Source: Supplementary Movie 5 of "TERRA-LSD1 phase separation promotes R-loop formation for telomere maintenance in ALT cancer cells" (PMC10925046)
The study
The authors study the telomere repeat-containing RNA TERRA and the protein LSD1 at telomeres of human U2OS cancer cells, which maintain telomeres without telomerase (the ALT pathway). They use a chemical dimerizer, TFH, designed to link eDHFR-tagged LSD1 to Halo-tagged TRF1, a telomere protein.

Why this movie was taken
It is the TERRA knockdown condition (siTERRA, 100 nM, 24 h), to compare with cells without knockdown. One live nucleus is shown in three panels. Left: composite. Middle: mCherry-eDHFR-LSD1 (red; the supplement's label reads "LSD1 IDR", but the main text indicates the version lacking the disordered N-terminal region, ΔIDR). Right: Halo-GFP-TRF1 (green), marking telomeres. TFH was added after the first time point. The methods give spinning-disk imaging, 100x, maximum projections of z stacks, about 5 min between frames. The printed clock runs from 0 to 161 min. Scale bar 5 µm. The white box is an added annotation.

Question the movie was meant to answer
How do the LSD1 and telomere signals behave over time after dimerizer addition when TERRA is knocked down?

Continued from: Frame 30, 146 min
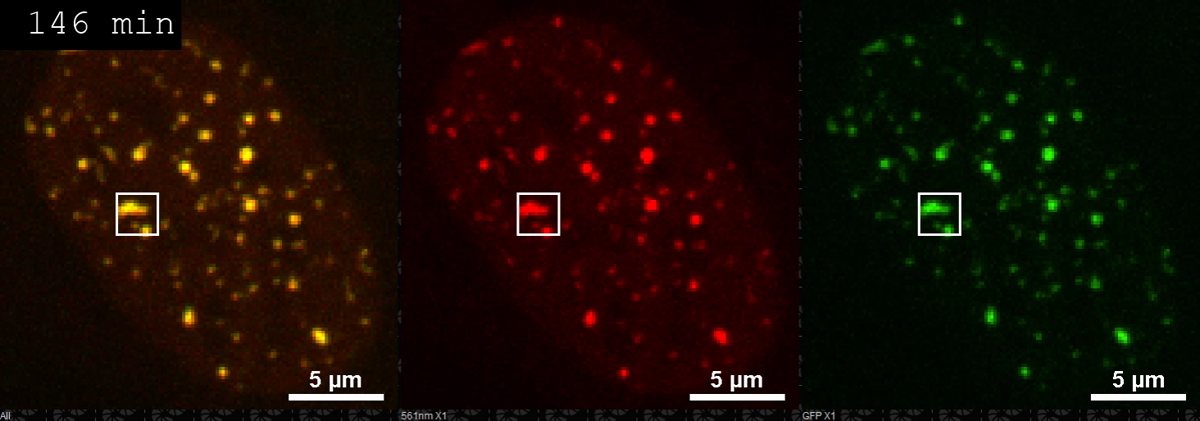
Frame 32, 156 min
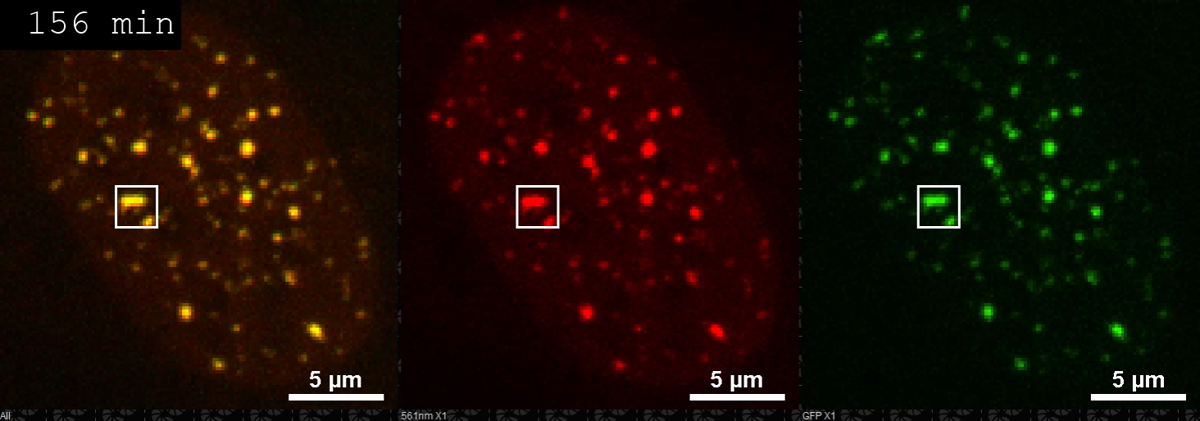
The telomeres show both outcomes of close contact: some hold, while another comes apart, and LSD1 stays bound at its plateau throughout. In the former column beside one of the brightest telomeres, the compact upper focus lengthens by 151 min and resolves into two lobes about 0.5 µm apart by 156 min, in both TRF1 and LSD1. Its apparent merger at 136 to 146 min was therefore probably reversible pairing or overlap in depth, not fusion. The lower pair stays about 0.65 µm apart.

The lower focus that closed by 136 min does the opposite: it stays single, keeps the signal of both former lobes and grows rounder, as expected if two telomeres have merged or stacked in depth. In the boxed group, the bar has now lasted 30 minutes. It looks more even along its length and perhaps slightly shorter (about 1.5 to 1.4 µm), but it is still a rod and the third member stays separate. Several other foci that looked stretched at 146 min have become rounder, supporting acquisition motion there, so part of the lower focus's rounding may share that cause, whereas the bar's persistence makes its elongation real. Under TERRA knockdown, recruited LSD1 still yields only isolated joins, probably restrained by chromatin.

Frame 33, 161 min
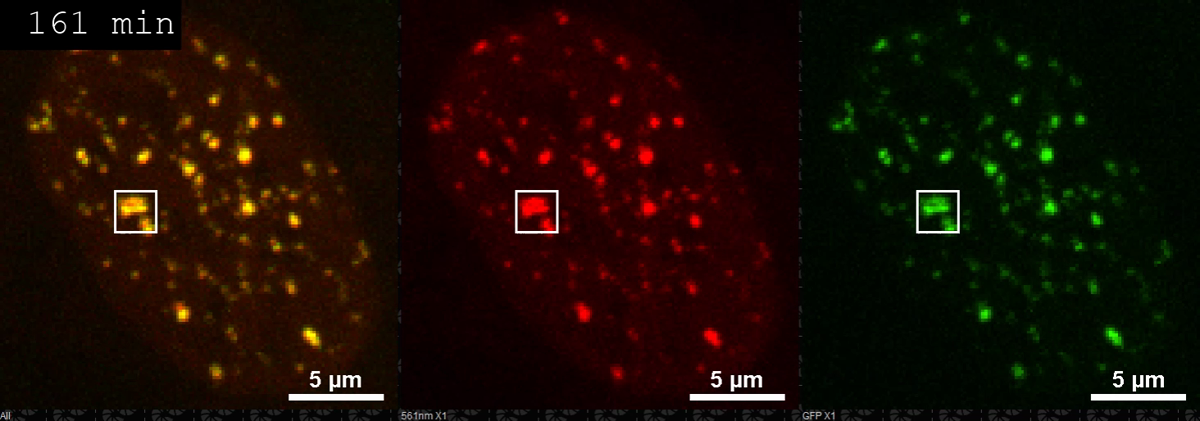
The telomeres end the recording as they have been for two hours: loaded with LSD1, locally paired in places, but not condensed. The boxed bar becomes broader and blockier over these five minutes, which could mean that its telomeres are starting to compact or tilt. More likely the nucleus moved during the z-stack: TRF1 shows two parallel bands there rather than one rounded body, and several distant foci gain a dimmer copy or tail on the same upper-left side. With no later frame, true rounding cannot be confirmed, and the third member, though smeared towards the bar, is still distinct.

The former column's upper pair stays resolved (about 0.5 to 0.6 µm), and so does its lower pair (about 0.7 to 0.8 µm), supporting reversible contact there. The lower focus that closed by 136 min is still single, so it, like the chain focus merged by 56 min, has not come apart. Recruitment therefore survives TERRA knockdown while general coalescence is absent. If this is ΔIDR-LSD1, attributing that absence to lost TERRA, rather than the missing tail, depends on the cells without knockdown.

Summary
In this U2OS nucleus, Halo-GFP-TRF1 binds telomeric repeats and anchors eDHFR-tagged LSD1 through TFH. At 0 min LSD1 is mostly diffuse among dozens of unevenly bright telomeres. It appears faintly at the strongest TRF1 foci by 5 min, loads most telomeres by 16 min and, relative to TRF1, levels off by about 26 to 31 min. Both signals and the nucleoplasmic pool then fade together until about 71 min and partly recover by 106 min, probably because focus or illumination changed; LSD1 per TRF1 stays nearly constant. A nucleoplasmic pool remains, so TRF1 anchors or dimerizer probably set the ceiling.

The loaded telomeres move without condensing into a few large bodies. Shared nuclear drift and rotation add to local chromatin motion, and contacts form and loosen: a pair that looks merged at 136 to 146 min separates again by 156 min. A few joins last. Two foci in the chain beside one of the brightest telomeres become one by 56 min and stay so. The lower two-lobed focus nearly detaches at 106 min, reopens once at 131 min, then is a single, rounder spot from 136 min that keeps the signal of both lobes. The boxed contact lasts from 126 to 161 min as a rod, until motion probably blurs its shape at the end. TRF1 foci stay numerous and dispersed throughout.

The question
After dimerizer addition under TERRA knockdown, LSD1 accumulates on telomeres within about 16 min, plateaus and stays, while telomeres remain dispersed, with only local and often reversible contacts. Compare 0, 16 and 31 min for recruitment, and 51, 106 and 161 min for the lack of general coalescence. The lasting joins are candidate exceptions, but projection leaves their fusion unproven.

The paper's movie of a nucleus without knockdown (Supplementary Movie 1) supplies the comparison. There LSD1 loads more slowly at first but climbs to about two and a half to three times the TRF1 signal, against about one here, while its nucleoplasmic pool falls by about a third. Its LSD1 bodies grow large, and boxed pairs round up within about 5 to 20 min of joining. The number of TRF1 foci alone separates the two movies poorly. The same construct label is used in both, so a missing tail alone would not explain the weak growth here. Knockdown is not visible, display settings may differ, and each condition is one nucleus, so a role for TERRA is supported rather than proven.

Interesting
First, the boxed telomeres stay joined for 35 min without clearly rounding up, while the lower pair does become round. Chromatin may hold the boxed pair side by side, or recombination intermediates may link them; tethering is known to hinder telomere coalescence in other cells (PMC8988007). I am moderately sure of the lasting contact, but not of its cause. Rapid 3D super-resolution imaging, with FRAP across the join or RAD51 inhibition, could test this.

Second, LSD1 plateaus at a fixed proportion to TRF1 while a diffuse pool remains, whereas without knockdown it accumulates far beyond that. One-to-one tethering may set the level here, with TERRA allowing further LSD1 to gather, or TFH or expression may differ between cells. I am confident of the plateau, less so of its cause. Titrating TFH, FRAP of LSD1 and release with excess trimethoprim, which competes for eDHFR, would separate these.

Third, a dim strand near one central telomere resolves into a row of spots between about 71 and 116 min. These could be telomeres along a shared chromatin structure, or chance alignment. Confidence is low. Labelling individual subtelomeres with dCas9 and tracking them in 3D, with and without TFH, could test for correlated motion.

